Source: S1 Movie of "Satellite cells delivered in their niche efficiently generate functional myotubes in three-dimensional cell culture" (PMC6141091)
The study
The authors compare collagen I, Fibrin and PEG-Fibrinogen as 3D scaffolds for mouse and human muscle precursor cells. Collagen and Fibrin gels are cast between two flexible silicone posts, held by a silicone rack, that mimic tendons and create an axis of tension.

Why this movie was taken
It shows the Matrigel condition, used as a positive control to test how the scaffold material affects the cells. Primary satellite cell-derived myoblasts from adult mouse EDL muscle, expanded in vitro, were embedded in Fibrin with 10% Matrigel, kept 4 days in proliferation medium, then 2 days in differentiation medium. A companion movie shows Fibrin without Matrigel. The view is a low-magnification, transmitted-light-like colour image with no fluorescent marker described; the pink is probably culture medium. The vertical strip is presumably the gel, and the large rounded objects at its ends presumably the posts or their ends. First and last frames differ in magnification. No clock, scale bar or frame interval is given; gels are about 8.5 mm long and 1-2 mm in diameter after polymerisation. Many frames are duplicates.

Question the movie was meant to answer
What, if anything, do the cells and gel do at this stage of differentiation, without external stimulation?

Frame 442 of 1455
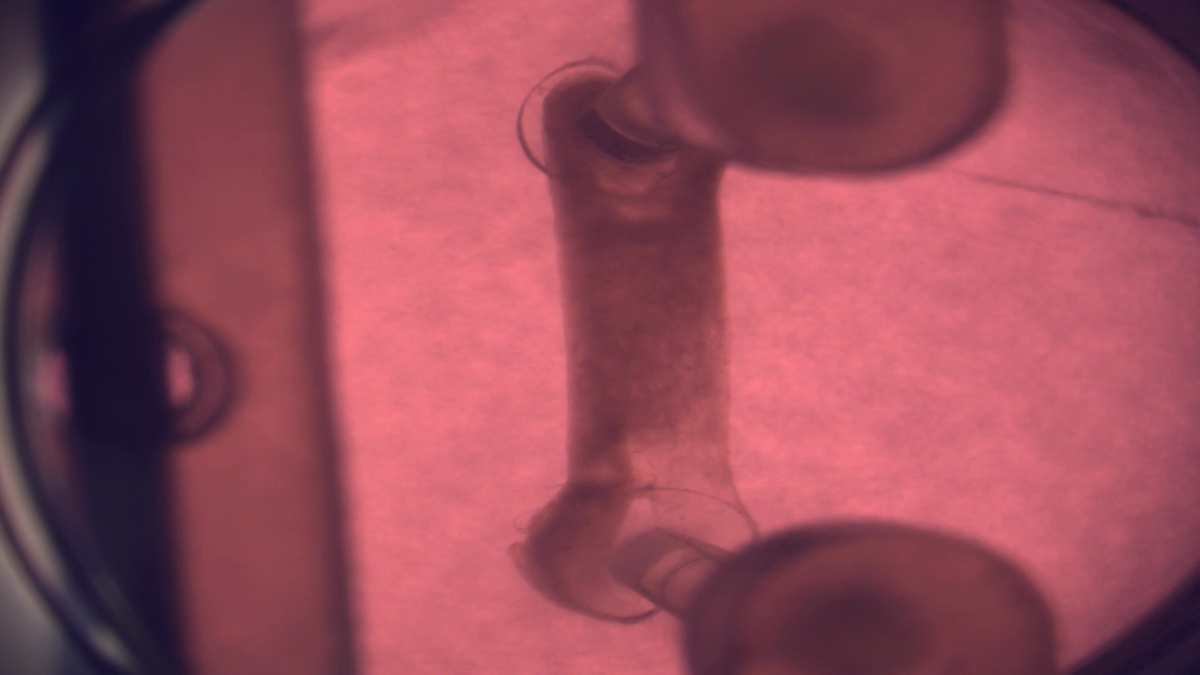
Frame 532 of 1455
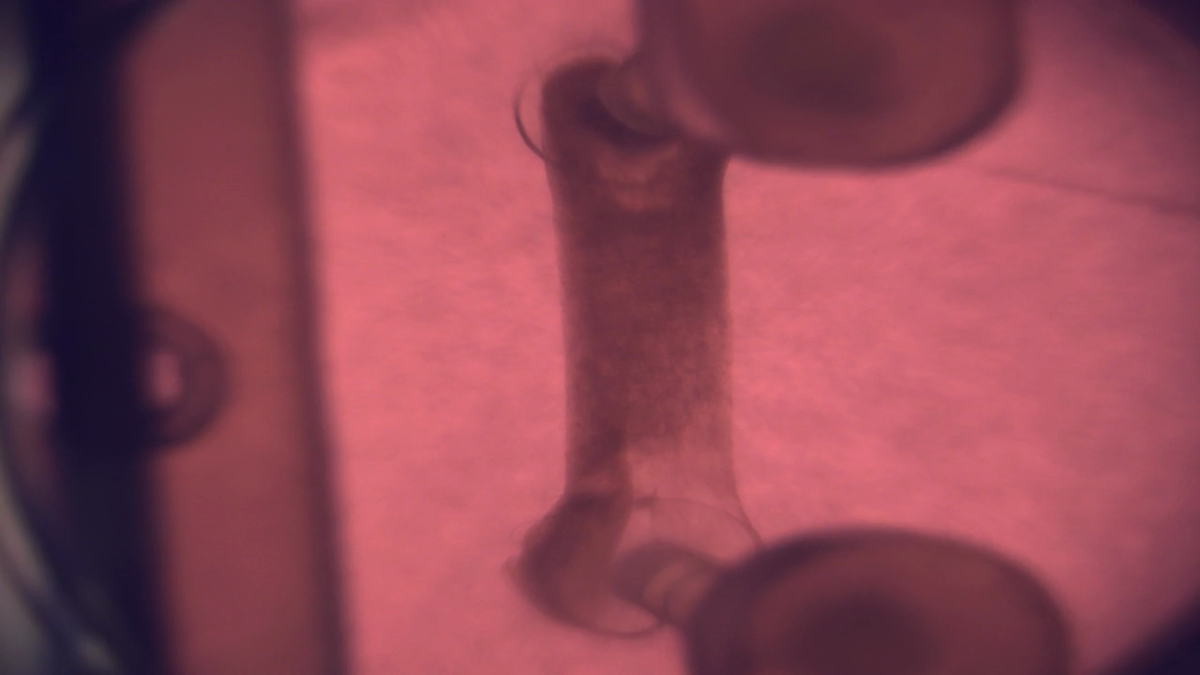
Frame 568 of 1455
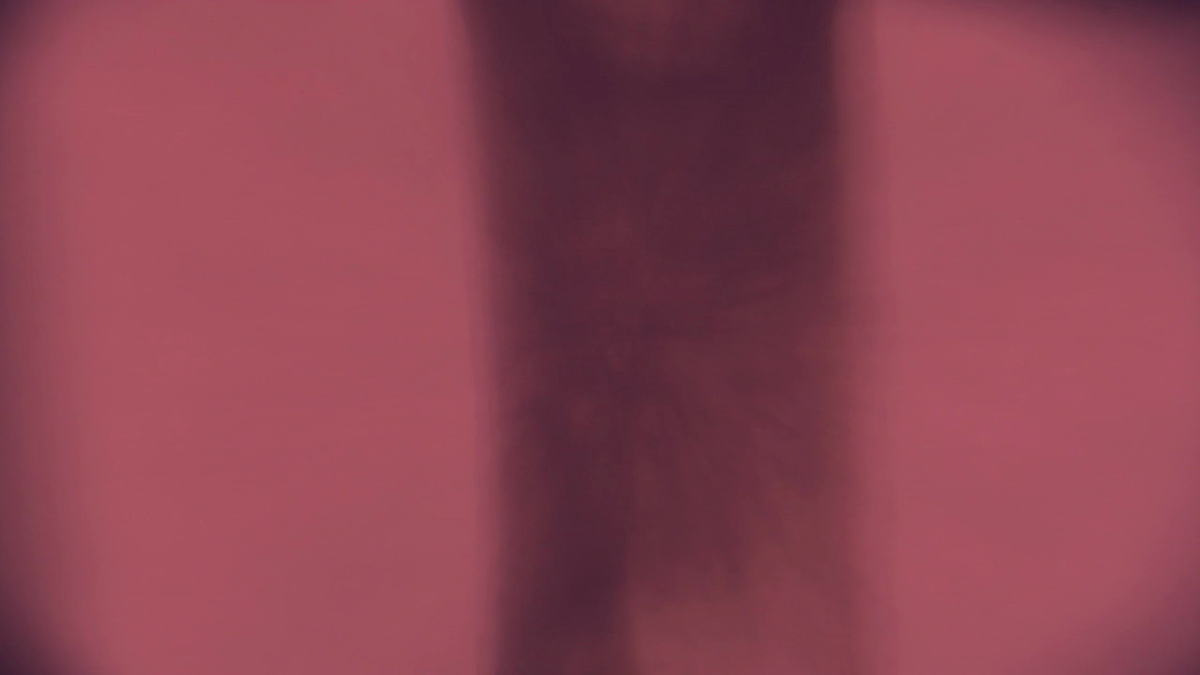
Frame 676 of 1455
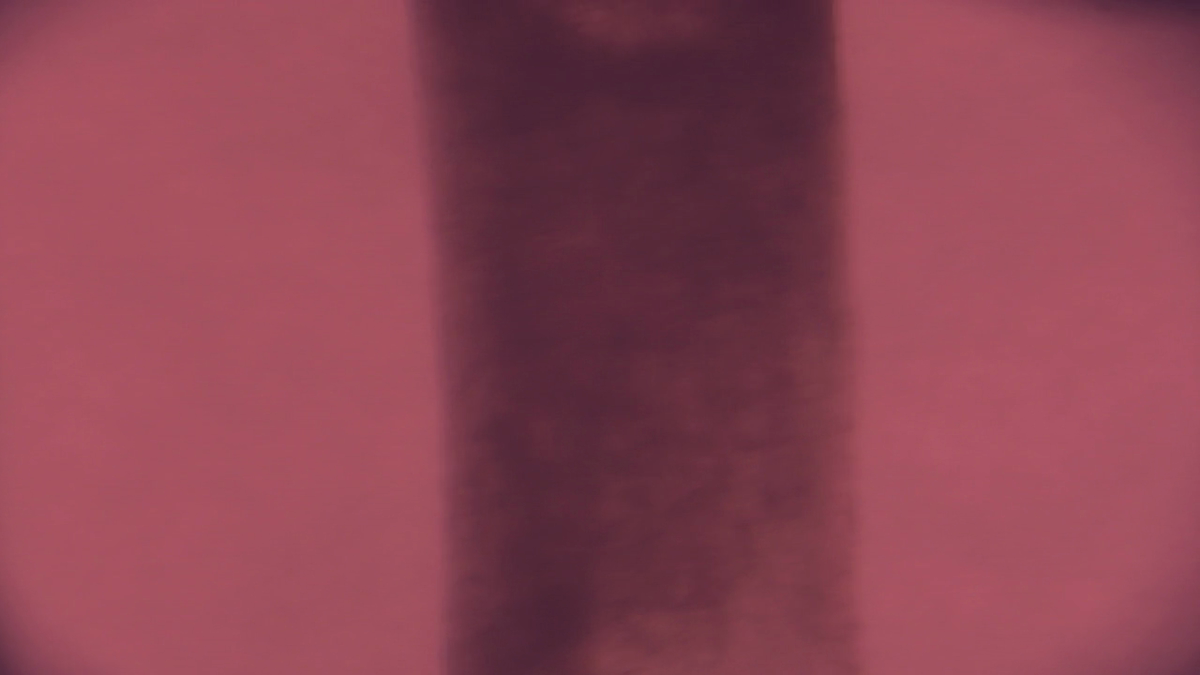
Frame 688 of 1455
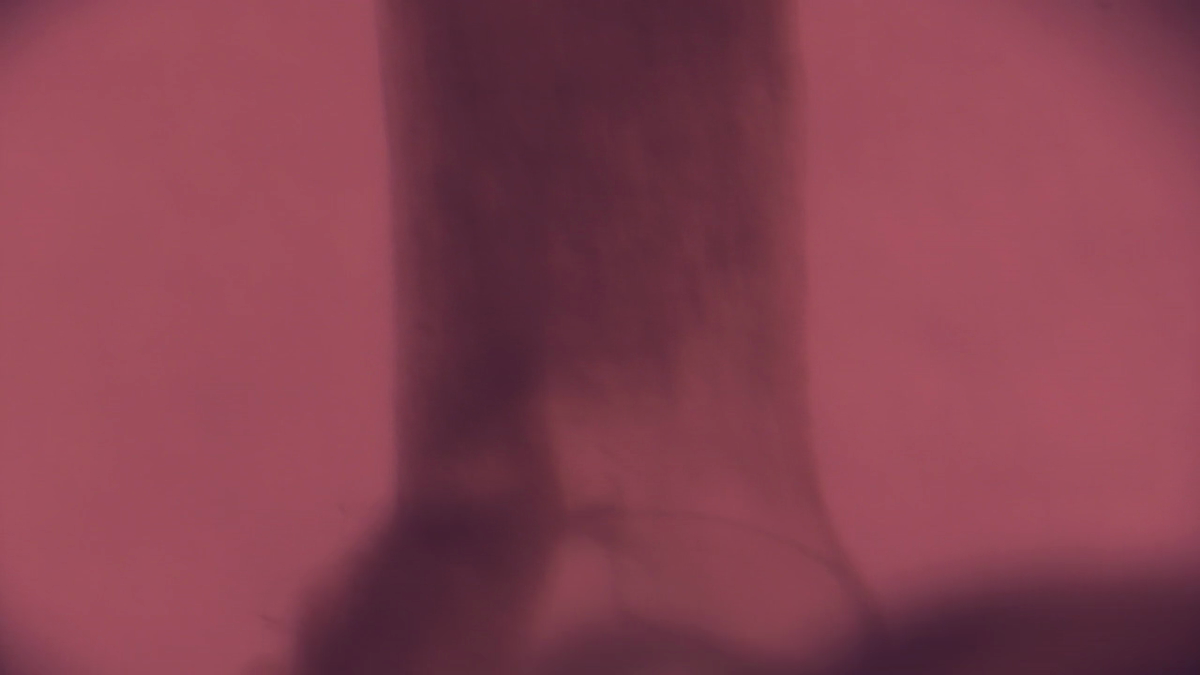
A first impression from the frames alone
Isolated twitches from rest move the whole tissue at once. Near frames 514, 628, 649-652 and 727 the still tissue moves as one and returns to rest, while the background or post bases stay put. Established knowledge: mature skeletal fibres are not electrically joined and normally need nerve input, whereas myoblasts can express gap junctions before and around fusion. Inference: the twitches need either coupling among nerve-free myotubes (residual gap junctions, stretch-activated channels, extracellular potassium) or a few dominant long myotubes that drag a passive tissue. The two explanations have very different meanings for maturity.

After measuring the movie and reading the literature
Lone twitches shorten a nerve-free muscle strip
A nerve-free strip of lab-grown mouse muscle gives brief lone twitches from rest, and in the one twitch seen over the whole strip all parts shortened together, but the film cannot tell whether the cells are wired together or a few long ones pull the rest along.

What wires the cells together cannot be settled here: there is no calcium or voltage signal, no blocker was used, and only every third frame is available. What can be judged is movement, in one gel.

The twitches are real: 4 of 4 named events are brief shortenings from rest. After nearly continuous activity up to about frame 466 the strip lies still until 511. At 514 its ends move towards each other and it shortens by 1.8%; by 517 it is back. The silicone rack does not follow. Closer views show 1.4% at 628 and 652, and 0.7% at 727 while the post cap stays still. The companion gel without Matrigel, measured the same way, varies by only about 0.02%. The view was nudged just before 628 and shifted just after 727; 514 and 652 stand clear of this.

Does the whole tissue shorten? Only 1 of the 4 events, 514, shows the whole band. There all four stacked quarters shorten by 1.7-1.9%, although the measuring windows overlap and smooth differences. In the two long views no quarter stretches while the strip shortens (0 of 70 and 0 of 85 frames). One small active spot pulling slack tissue in series would not do this. Fibres running from post to post beside passive gel would, and the centre shortens about twice as much as the edges at 514. So the 'dominant long myotubes' remain possible.

Is it one electrically joined sheet? The evidence is mixed. For shared activation, the upper three quarters shorten closely together (r = 0.75-0.93). Against it, twitches are graded, 514 being about half the largest; bending is weakly tied to shortening (r = 0.38, 0.27); the lowest quarter is partly independent; and 649 bends the strip without shortening it, just before 652 shortens it. I infer that different sets of myotubes join different twitches, but sparse sampling, fused twitches and end mechanics could create some of this variety. Partial coupling, stretch and chemical triggers are untested.

The paper reports the contraction and its absence without Matrigel, and I found no analysis of single twitches or synchrony. Spontaneous twitching of 3D muscle is known. Apparent synchrony in nerve-free rat myotubes, with coupling proposed, is published. What is left is a strain profile of one twitch in one 3D gel: a modest new case of a known behaviour.

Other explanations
1. Widespread electrical coupling (incomplete fusion or gap junctions), about 25%. For: uniform lengthwise strain at 514, high correlation among the upper three quarters, similar columns at 652, precedent in a check. Against: graded size, weak link between bending and shortening, bottom quarter partly independent. An all-or-none syncytium is less likely; partial coupling is open.
2. A few dominant full-length myotubes dragging passive tissue alongside, about 20%. For: uniform lengthwise strain is expected from post-to-post fibres; centre column shortens about twice the edges at 514 (edge columns are less reliable). Against: at 652 three columns shorten similarly; patterns vary. Overlaps the best reading.
3. Touch or stage movement through stretch-activated channels, about 4% as a general cause. For: nudge at 607-622 before 628. Against: no stage movement before 514 or before 649; at 730 the move follows 727. Possible for 628 alone. Self-generated stretch is untested.
4. Stage, focus or compression artefact, under 1%: opposed motion of the two ends, fixed rack, quiet S2.
5. Extracellular potassium or another diffusible signal: untested, no evidence either way.

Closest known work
Nearest, PMC5095645 (opened, passages read): nerve-free primary rat myotubes on electrode arrays fire spontaneous bursts in apparent synchrony across 0.8 mm, spreading at 150-200 cm/s; the authors propose electrical coupling through incomplete fusion but do not separate it from branches of one cell. Same: no nerves, spontaneous, apparent synchrony, same ambiguity. Left as new here: only that a 3D mouse strip shows near-uniform lengthwise strain in one isolated twitch.
PMC4337710 (opened, passages read): human myobundles twitch spontaneously after 3-5 days of differentiation; it states this was earlier reported for rodent 3D muscle (Dennis and Kosnik 2000, not opened). Differs: human cells; no strain map or synchrony test in the passages read.
PMC5760720 (opened, passages read): fibrin-based human stem-cell muscle bundles contract spontaneously after 10-14 days and show spontaneous calcium transients. Differs: human cells, later onset.
PMC1513252 and PMC5457768 (not opened; search results): connexin 43 overexpression and gap-junction communication in myoblasts; leads only.

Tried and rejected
Stage-motion artefact: tested against rack, background and post cap; rejected for 514 and 652, and for 727 at the twitch frame. Single small region stretching its neighbours in series: no lengthened quarter in 0 of 70 and 0 of 85 shortening frames; the first-reader refutation 'one region contracts, rest carried' is thus not met lengthwise, but is not excluded for fibres in parallel. Principal components: three modes hold 98% of band motion, but a strip held at both ends would give few modes anyway, so this was not used. Propagation: not measurable with a twitch lasting one or two samples. Late-segment zero had to be taken from the longest frames. The first tracking script failed and was replaced; one S4 run gave no output and was redone.

